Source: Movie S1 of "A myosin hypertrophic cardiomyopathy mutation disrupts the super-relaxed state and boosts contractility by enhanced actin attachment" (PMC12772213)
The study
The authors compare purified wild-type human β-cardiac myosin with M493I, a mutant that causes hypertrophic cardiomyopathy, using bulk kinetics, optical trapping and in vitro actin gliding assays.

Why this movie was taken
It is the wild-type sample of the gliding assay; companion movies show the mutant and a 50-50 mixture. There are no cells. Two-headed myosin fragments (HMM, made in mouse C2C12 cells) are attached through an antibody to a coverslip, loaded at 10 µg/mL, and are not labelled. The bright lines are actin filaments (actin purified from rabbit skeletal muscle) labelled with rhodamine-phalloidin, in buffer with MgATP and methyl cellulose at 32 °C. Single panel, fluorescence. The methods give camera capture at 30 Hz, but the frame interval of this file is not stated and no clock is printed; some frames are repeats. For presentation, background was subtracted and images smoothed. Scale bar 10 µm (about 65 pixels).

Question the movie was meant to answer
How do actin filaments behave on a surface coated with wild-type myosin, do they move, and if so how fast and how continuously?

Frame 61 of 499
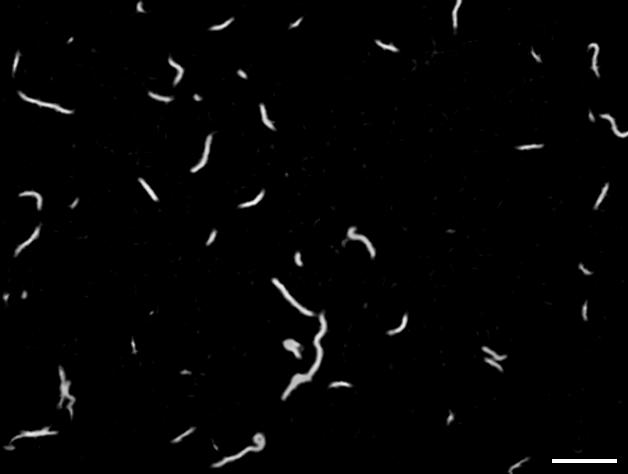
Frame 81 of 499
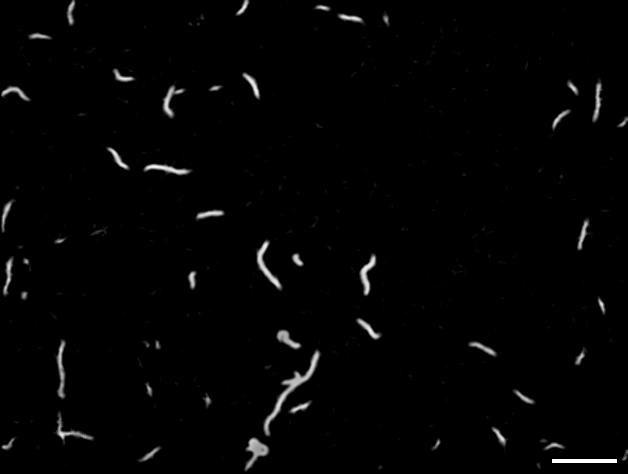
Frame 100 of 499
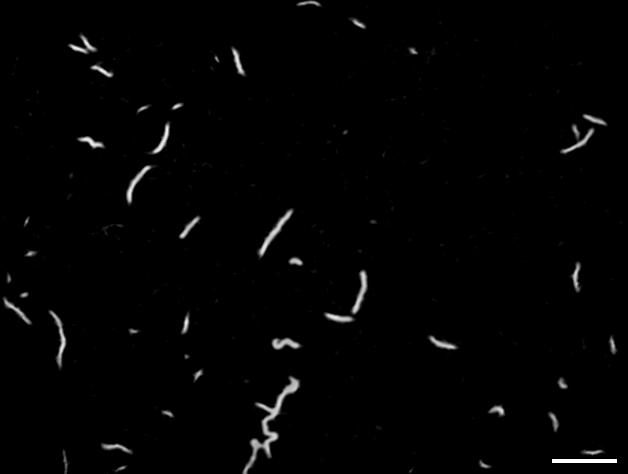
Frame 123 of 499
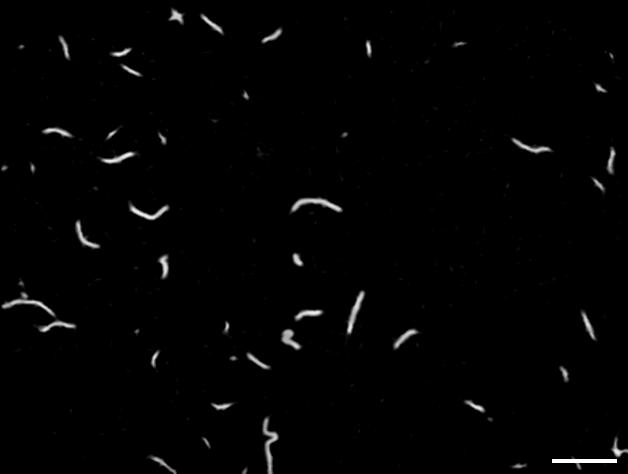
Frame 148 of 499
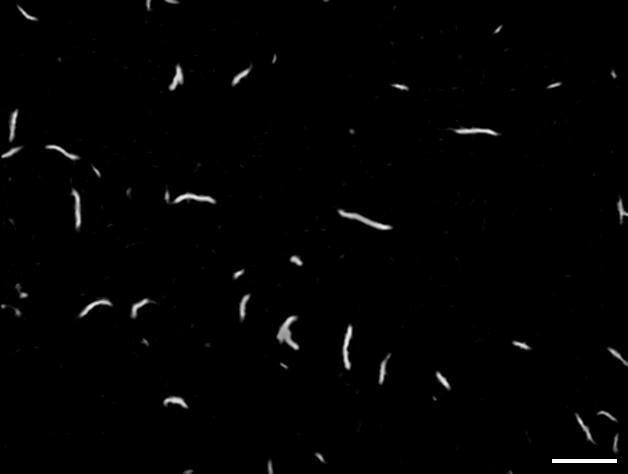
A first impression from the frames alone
Two filaments about 300 frames apart are held at nearly the same surface spot. Seen: the early strand slows and crumples at a coil that stays put at the lower edge. Much later another filament enters there, stops with its upper end fixed and repeatedly folds. Compared by eye on the contact sheets, the two holding points agree to about 1 µm. A small spot at the left edge keeps its place from about 145 to 483, so drift is unlikely over that period. Inference: a returning pin favours a lasting surface feature (inactive head cluster, denatured HMM, antibody or glass defect) over damage carried by each actin filament. The summary proposed this test as a future experiment, but the movie may already contain an example. Some filaments seem to pass near the spot in between without stopping, so capture would be probabilistic. Two events could be coincidence.

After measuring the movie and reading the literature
One invisible surface spot may snag two filaments
In one movie, two different actin filaments gliding in about 50 seconds apart were each caught within about 0.1-0.4 µm of the same dark spot on the myosin-coated glass, which suggests, but with a single example does not prove, a lasting sticky point on the surface.

In a gliding assay, actin should slide steadily over the myosin lawn. When something grips a filament, motors behind the grip keep pushing and it folds. The first reader proposed that two filaments, about 300 frames apart, were gripped at one place. The positions are confirmed, and tighter than claimed. The cause cannot be tested here: there is one such site, in one movie, and no labelled myosin or second field.

The first filament enters near the lower edge, its tip hooks at about frame 55, and the shaft piles into a coil. Its leading end escapes downward, but one point, finally the tail, stays fixed until about frame 109. The second arrives near frame 379; its tip stalls, the end piece breaks off at frames 388-389 and glides away, and the remainder folds repeatedly until the last frame. An automatic search for stationary ends found both, at (254,443) and (254,441): 0.1 µm apart, or 0.4 µm after drift correction. In between the spot is dark for about 270 frames, roughly 50 s (inference), apart from one small filament crossing without pause.

Two details differ from the first reading. The coil is a separate filament, not the large strand. And the second grip is extended: 2 µm stay straight while folds form behind.

Is it chance? Of 12 hold sites, 1 was used twice. Traffic-weighted placement gives so close a pair in 0.5-2% of trials, up to 6% at looser tolerance. By visits, 0.31% normally meet a hold, so one re-hold in nine later visits has probability 2.8%. Against this, 0 of 7 later visits to other hold sites were held, the case was noticed before it was tested, and similar paths were not modelled. I therefore keep about 25% for coincidence and 70% for a lasting feature at this one site. The companion movies have no convincing long holds, so they cannot test it, but they argue against a camera fault.

What the feature is remains open. Inactive heads are the textbook candidate, yet the authors blocked the surface with unlabelled actin; a residual cluster, coating defect, debris or fixed unlabelled filament are possible. Damage carried by actin alone does not predict the shared place.

The paper calls wild-type motion persistent; Fig. 1C shows the second hold as an uncommented curl, and the supplement adds only movie legends. Pinning by defects, and breaking of pinned filaments, are established; the nearest paper opened is on microtubules. Only the mapped repeat capture is left as new, and a fixed defect would predict it. The next step is to map holds over many fields.

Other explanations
COINCIDENCE of two unrelated holds, about 25%. For: one pair, found post hoc; similar paths; 0 of 7 re-holds elsewhere; odds up to 5.6% at 6 px. Against: odds of 0.5-2% at 3 px and 2.8% by visits. Visits that are not held do not exclude a probabilistic pin.

DAMAGE OR STICKINESS CARRIED BY EACH FILAMENT, as sole cause, about 4% (overlaps with coincidence). Against: it does not predict the same place twice. Filament length may still decide who is caught: both held visitors were longer than those passing (2 against 2, not a test).

UNLABELLED BLOCKING ACTIN fixed at the site: a version of the lasting surface feature, invisible in this channel. Not separable.

LEFT-BEHIND LABELLED STUB: not favoured; the disc reads near zero between visits, though background subtraction could hide a faint stub.

CAMERA, DRIFT OR SPLICE ARTEFACT, about 1%. The pixels are not held in the other movies; a filament crosses the spot moving; drift is 2-3 px over the gap; no repeated frames.

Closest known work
Nearest opened: PMC9719553 (passages). Gliding microtubules are pinned, probably at a defective motor or dust, bend and break; 111 of 116 breaks occurred while pinned. Same: pin, fold, break, suspected obstacle. Differs: microtubules on kinesin; return to one place not tested in the passages read. Left as new: only one mapped repeat capture.

PMC12056559 (opened, passages): simulations; says surface defects or inactive motors pin filaments and that an extended pin has been proposed to cause beating. Differs: no recapture.

PMC6494787 (opened, passages): dead heads act as obstacles; affinity purification or blocking actin raises the motile fraction. No hot-spot positions in passages read.

PMC12597268 (opened, passages): the S2Tag assay, with dead-head removal.

PMC11445438 (opened, passages): long-lived motility assay; rigor-like heads; no mapped pins seen.

PMC4995457, PMC7948409: abstracts only, actin breakage. PMC1282154 (Winkelmann 1995): not in the open collection.

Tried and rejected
1. A third hold at the same place (kink of the large strand at 274,437): rejected, its tip moves on.
2. Recapture at the long-held site (297,347), frames 470-499: rejected, a long filament gliding through.
3. Pixel dwell time as a hold measure: confounded by long filaments.
4. Endpoint lists for movies 2 and 3: dominated by slow gliding, not used as hold counts.
5. The left-edge spot as a perfectly fixed marker: it moves 2-3 px, so raw and corrected offsets are both given.
6. Length as the deciding factor: of 83 sampled visits by objects of at least 45 px, only 1 met a hold, so length alone rarely causes a hold.
7. All 13 holds were checked as thumbnails: an end stays near its mark in each, but several are short filaments and a few are brief, so the list is approximate.

